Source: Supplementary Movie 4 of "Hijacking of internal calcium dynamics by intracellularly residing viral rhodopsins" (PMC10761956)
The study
The authors examine OLPVR1, a light-sensitive rhodopsin encoded by a giant virus thought to infect algae. They express it in Xenopus oocytes, a human cell line and Xenopus laevis tadpoles, and test what illumination does.

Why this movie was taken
It belongs to the behaviour tests on living tadpoles. One cell of a two-cell embryo was injected with OLPVR1 mRNA (1 ng); the tadpole was filmed 4 days later. OLPVR1 was not targeted to any tissue, so the animal was bathed in tubocurarine (0.5 mM, blocks the neuromuscular junction) and tricaine/MS-222 (0.02%, anaesthetic blocking sensory-motor transmission) to separate effects in muscle from those needing nerve transmission. Single greyscale view of one tadpole, by a camera on a microscope; tadpoles were placed in 35 mm dishes. No fluorescent marker is described. Green light (510-530 nm) is applied once for about 8 s; its onset frame is not stated. No clock or scale bar is visible in the two frames seen.

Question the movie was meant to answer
What, if anything, does the tadpole do before, during and after green light with these drugs present?

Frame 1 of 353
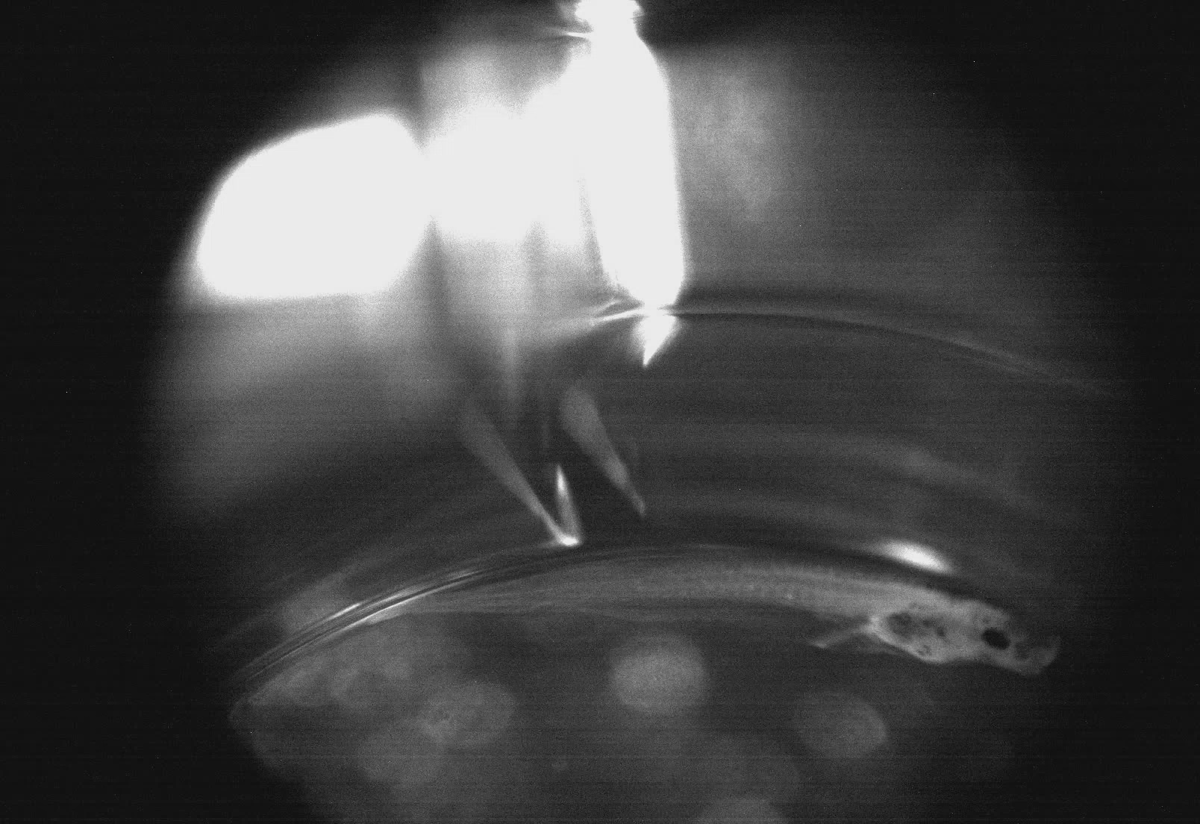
The animal is a 4-day-old Xenopus tadpole, whose main motor organ is its axial muscle: segmented blocks flanking the notochord and spinal cord from trunk to tail. Normally, spinal motor neurons release acetylcholine onto these fibres, which depolarise, release calcium from the sarcoplasmic reticulum and shorten; alternating left and right activity makes the body swim. Here tubocurarine should block the muscle's acetylcholine receptors, while tricaine suppresses sodium-channel firing in nerve, and possibly in muscle too. Because mRNA entered one cell at the two-cell stage, OLPVR1 should be found mainly on one side of the body, in many tissues including muscle and neurons, though nothing here reports where it is. If green light still moves the animal, the trigger probably lies within muscle, downstream of the synapse; stillness would point to a need for nerve transmission.

At this moment the tadpole shows no sharp bend or coil. Its pigmented eye, rounded belly and narrow tubular hindgut outlet are visible, and faint repeating segments mark the trunk muscle. The body and tail form a shallow arc along the curved dish edge, probably passive resting rather than one-sided contraction. This looks like relaxed muscle, but one frame cannot prove paralysis or show whether green light is on.

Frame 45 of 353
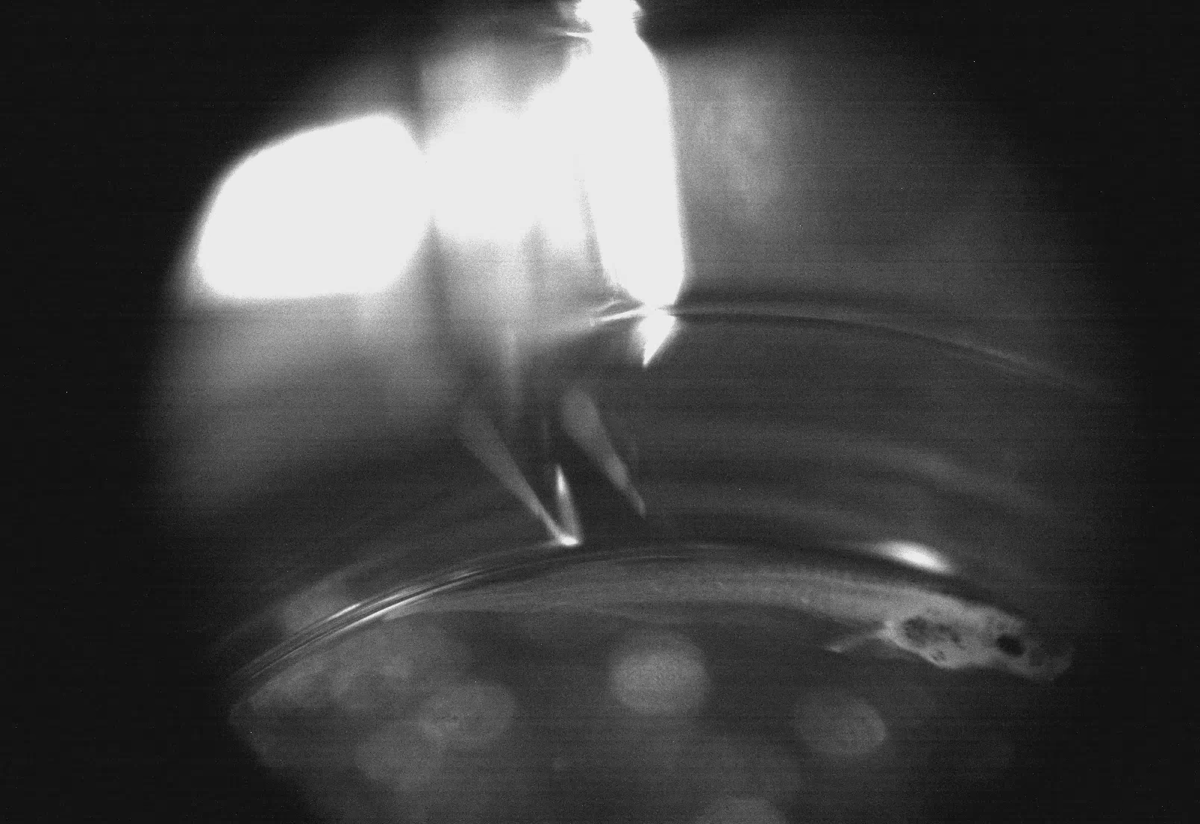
The tadpole creeps headfirst along the dish edge without using its swimming muscle. Eye, belly and hindgut outlet advance together by about half an eye's width, at a slow and nearly even pace, while the body keeps its shallow arc. No myotome block visibly shortens and no bend travels down the trunk, so the axial muscle appears mechanically silent, as expected if tubocurarine and tricaine are blocking the motor pathway.

The glide probably comes from skin cilia. In young Xenopus, multiciliated epidermal cells beat to push water from head to tail, which can carry an immobilised animal slowly forward; this beating needs neither motor neurons nor muscle contraction, so it can persist under these drugs. Drift in the bath could look the same, and the cilia are not resolved here. Steady motion without a sudden start gives no sign of a light-triggered response, and nothing marks green light onset. This serves as a baseline against which any contraction should stand out.

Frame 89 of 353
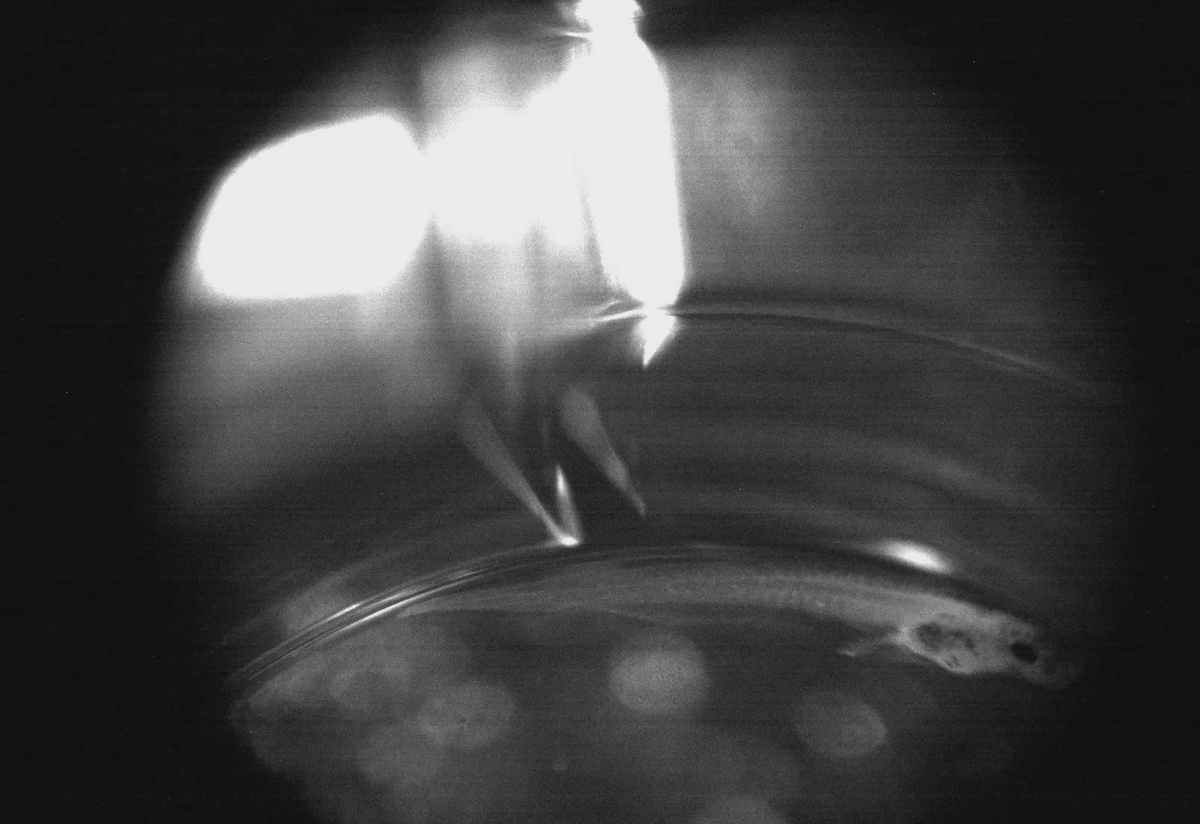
The tadpole keeps gliding headfirst with its axial muscle mechanically silent. Eye, belly and hindgut outlet again advance together by roughly half an eye's width, about the same distance as in the previous interval and without any start, stop or jerk. The head follows the dish curve while the trunk keeps its shallow arc, and no segment visibly shortens on either side. The myotome pattern is slightly easier to see now, but without any bending this more likely reflects the animal's changed position under the lamp than contraction.

This sustained, even pace fits a constant push, such as beating epidermal cilia, better than swimming strokes or a twitch, although a slow bath current remains possible. Nothing yet indicates that OLPVR1 has been activated: either green light is still off, or it has not produced a visible contraction. Because light onset is unmarked, this stillness cannot yet be read as a failure to respond.

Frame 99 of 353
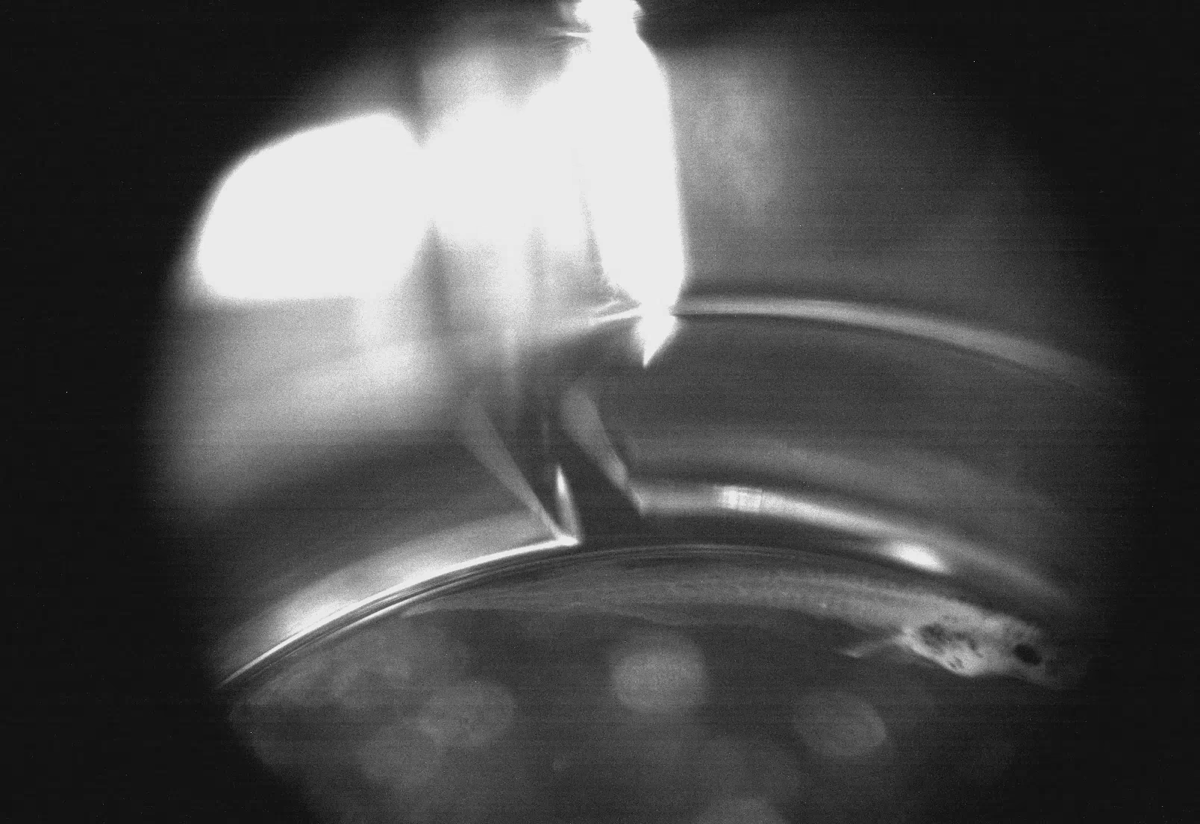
Green light is probably just reaching the tadpole, but its muscle has not yet responded visibly. From about frame 94 onward, new illumination builds steadily along the dish wall beside the animal, unlike the stable lighting before. This makes it the best candidate so far for stimulus onset, although a greyscale image cannot confirm wavelength and a shifted lamp could look similar.

Through this brightening, eye, belly and hindgut outlet keep creeping forward together by a small fraction of an eye's width, close to the earlier pace. The trunk keeps its shallow arc, with no sudden bend or shortened myotome, so the slow glide continues unchanged.

If this is green light, OLPVR1 should now be absorbing photons through its retinal. Any later steps, such as a rise in muscle calcium, either remain too small to produce visible force or need more light or time. Because the light is still rising, this stillness may be only latency; the frames that follow are the real test.

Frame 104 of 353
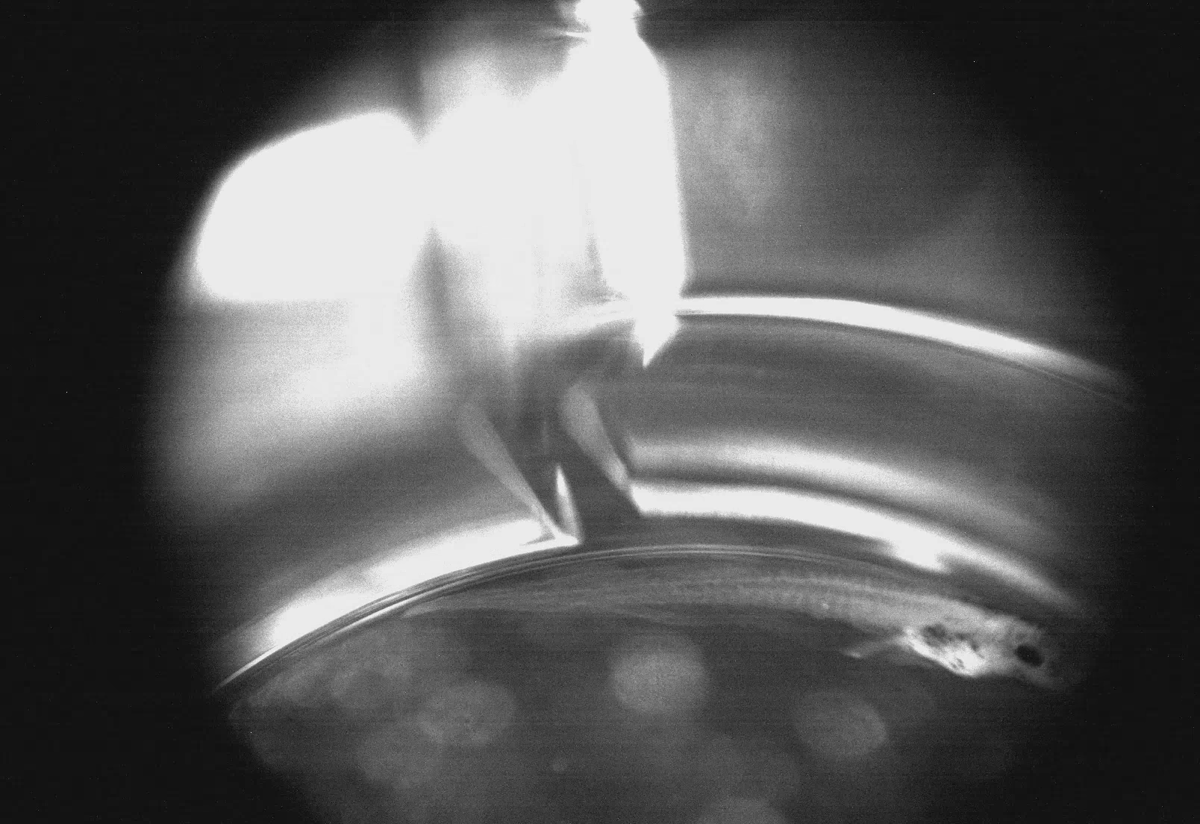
The tadpole's muscle still produces no visible force, although the animal itself is now clearly receiving more light. The illumination keeps climbing along the wall, and the belly, head and trunk muscle segments also brighten, which strengthens the case that the stimulus is reaching tissue that may contain OLPVR1. The sharper segment pattern can be explained by this extra light and should not be read as contraction.

Eye and belly creep forward only slightly, within the earlier glide, while the trunk and tail keep the same shallow arc. No side shortens and no twitch appears as the light rises, so the slow forward push, probably ciliary, seems undisturbed.

If OLPVR1 is active in muscle, the signal has probably not yet raised calcium around the myofibrils enough to engage actin and myosin. Because the light is still rising and the frame interval is unknown, subthreshold signalling and no response at all remain indistinguishable.

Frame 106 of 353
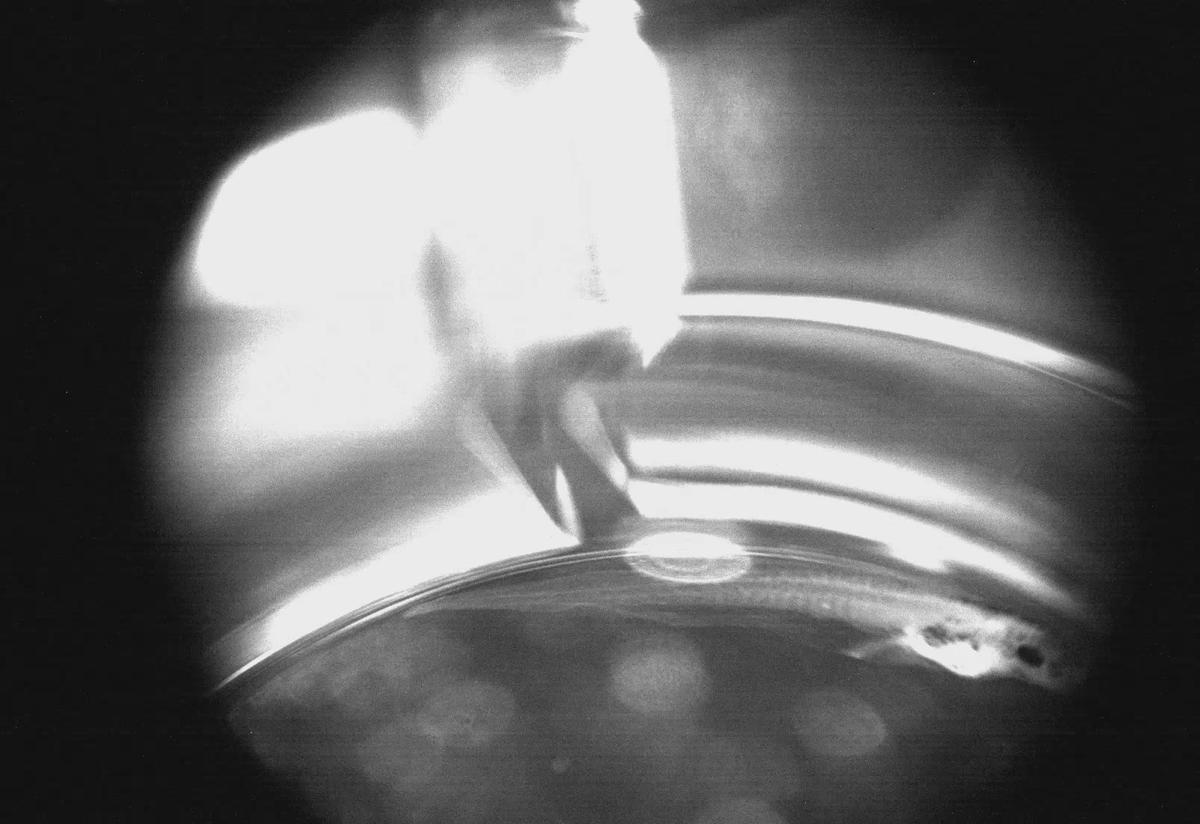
The tadpole is now under strongly rising light, and its axial muscle has not yet responded visibly. The rise that began just after frame 94 continues without a break: head, trunk and tail all brighten, while the background away from the lamp at first barely changed, so this is added light rather than camera exposure. It fits a green lamp being brought toward the dish. A sharply bounded patch appears at frame 105 beside the animal; its concentric rings look like a reflection of the lamp face on the dish, so it probably marks the lamp's approach and not the spot where most light enters the body.

Eye, belly and hindgut outlet hold essentially the same positions, and trunk and tail keep their shallow arc, with no myotome shortening on either side. Photon absorption by OLPVR1 should be nearly immediate, but force requires calcium to rise around the myofibrils and cross-bridges to form. This early in a stimulus that is still climbing, stillness is compatible with that delay and does not yet show a failure to respond.

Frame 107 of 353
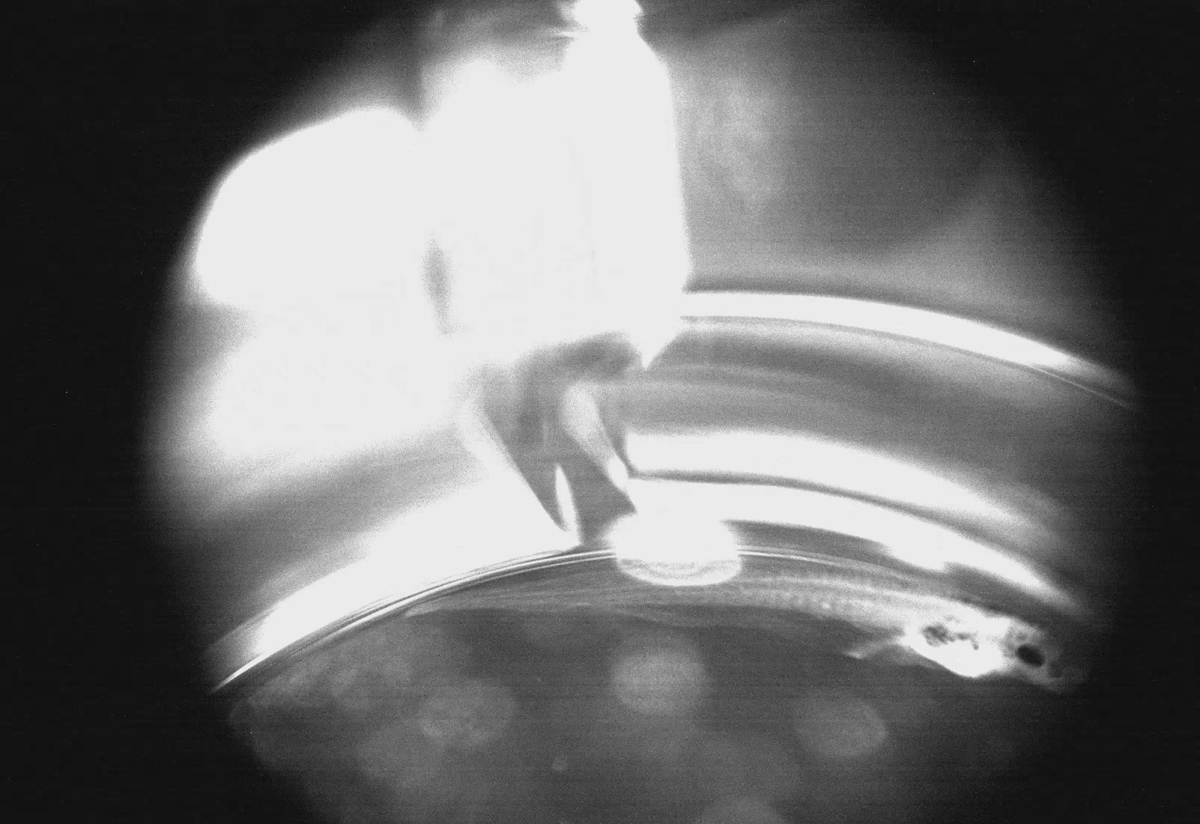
The tadpole's axial muscle is still producing no visible force as the probable green stimulus strengthens. Eye, belly and hindgut outlet stay in place, the tail tip remains beside the wall, and the body keeps its shallow arc, with no bend or myotome shortening on either side. The tail itself is now clearly brighter than before the light, and trunk and head brighten with it, so the added light reaches much of the body.

That matters because the tail is mostly myotome, spinal cord and notochord, so any OLPVR1 in its muscle fibres should now be absorbing light. The bright patch beside the front of the tail, behind the hindgut outlet, is probably a reflection of the lamp, so its small shift toward the tail tip suggests that the lamp is still being positioned and says little about which segments are lit best. The glare could hide a small local twitch at the wall, but not a bend of the whole tail. A stimulus this young cannot distinguish the delay before calcium release and cross-bridge force from no response at all.

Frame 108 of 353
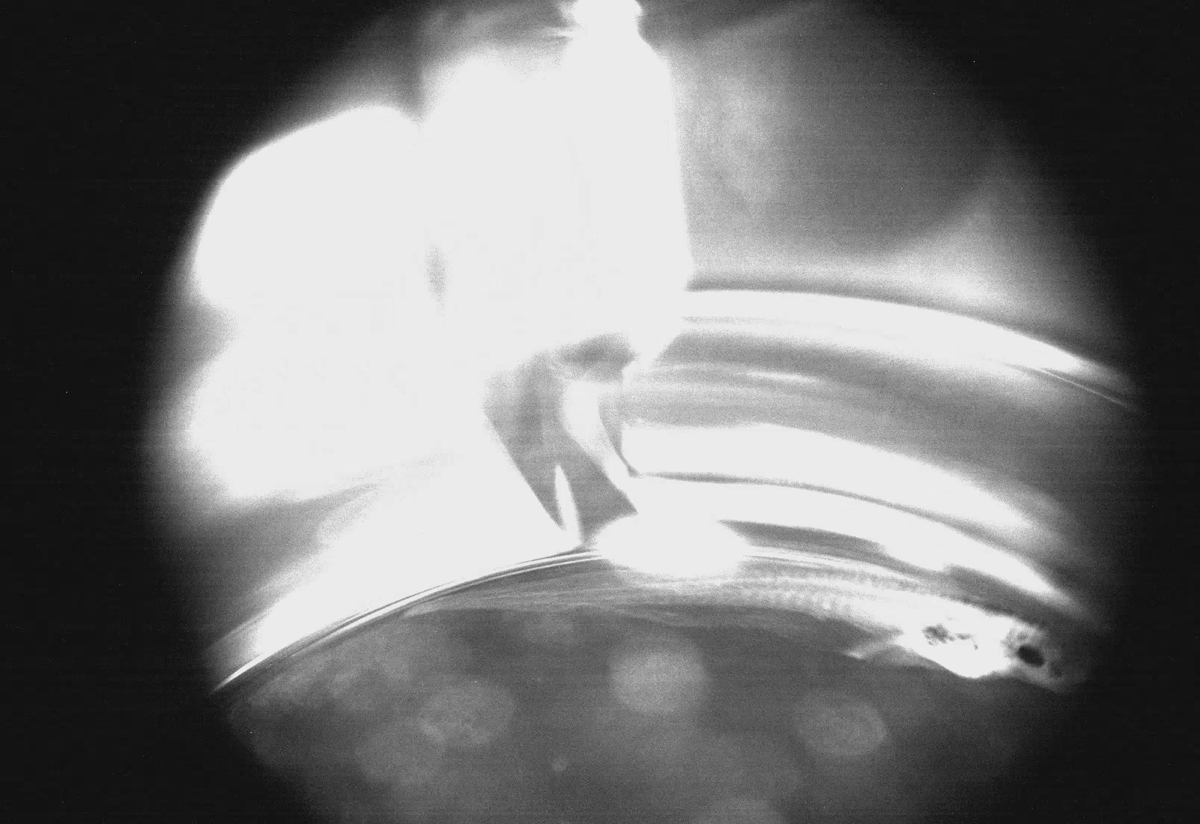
The tadpole's axial muscle remains mechanically silent while the probable green stimulus climbs again. Eye, belly and hindgut outlet hold their positions to within the resolution of the frames, and trunk and tail keep the same shallow arc. The myotome rows in the trunk stand out more clearly but sit where they were, so extra light, not shortening, explains their contrast.

Light is now reaching trunk muscle as well as the front of the tail, so any OLPVR1 there should be absorbing more photons. Because illumination is still rising from frame to frame, the stimulus has probably not reached full strength, and one more still frame adds little evidence against a response. Calcium could be starting to rise inside the fibres without yet producing force, but nothing here reports calcium. The patch beside the front of the tail is now saturated, so a small twitch directly beneath it would be hidden, whereas a bend of the whole body would still show.

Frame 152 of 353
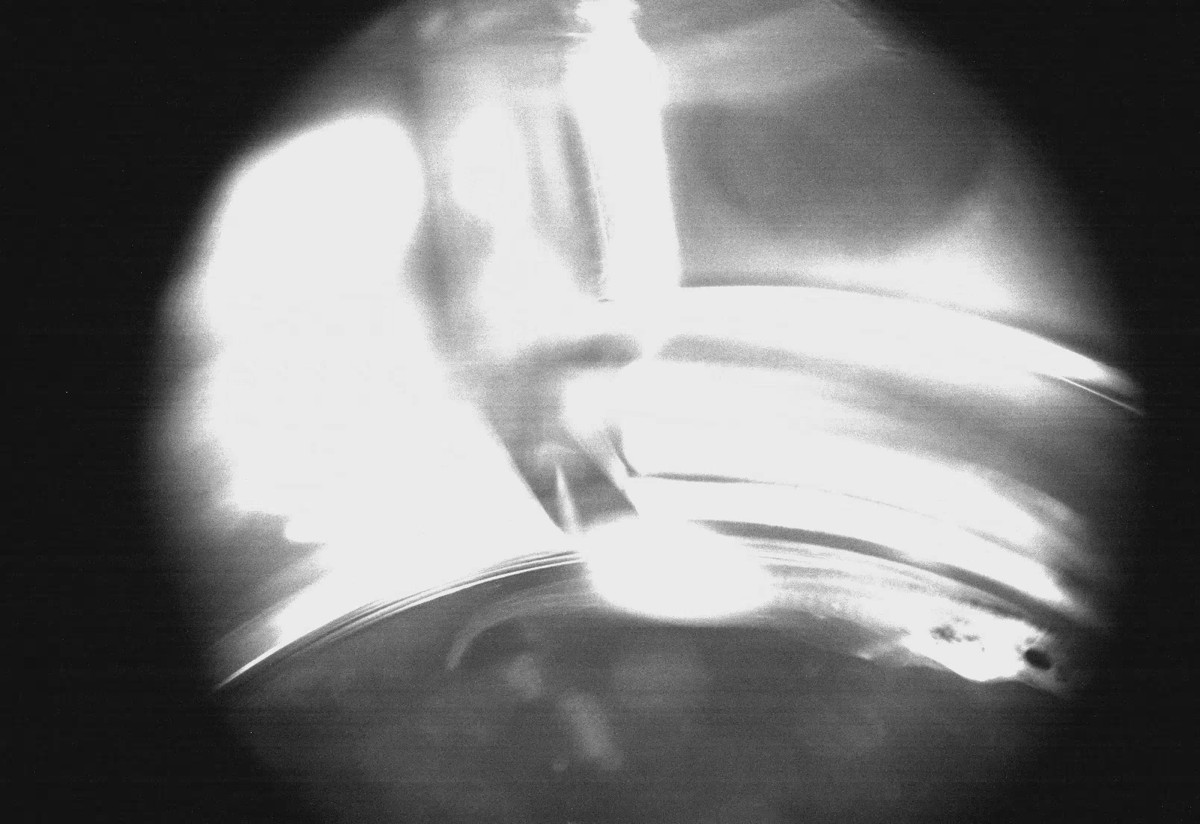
The tadpole's tail has now contracted: its rear part bends away from the dish wall toward the side of the hindgut outlet, and the tip curls into a hook. The tail tip stays beside the wall through frame 113, leaves it at frame 114, at the peak of the glare, and reaches most of its final curl by about frame 120. It then tightens only slightly through frame 152 while the light stays on. The earlier stillness therefore looks like latency: about 20 frames from the first rise of added light, and 9 from the appearance of the patch.

Eye and belly creep forward more slowly than before, so the force is local to the tail. A quick bend that is then held, with no alternating strokes, resembles sustained muscle shortening more than swimming. With tubocurarine and tricaine present, OLPVR1 probably acts within the muscle itself, raising calcium around the myofibrils and keeping cross-bridges engaged. Whether that calcium comes from internal stores or enters after depolarisation cannot be told here.

The animal lies nearly in profile, so the curl runs toward its belly side in this view. Stronger left or right muscle would bend an untwisted tail toward or away from the viewer; the tail may be twisted, or dorsal and ventral fibres may differ in force. Without an uninjected control, heating or incomplete drug block remains possible.

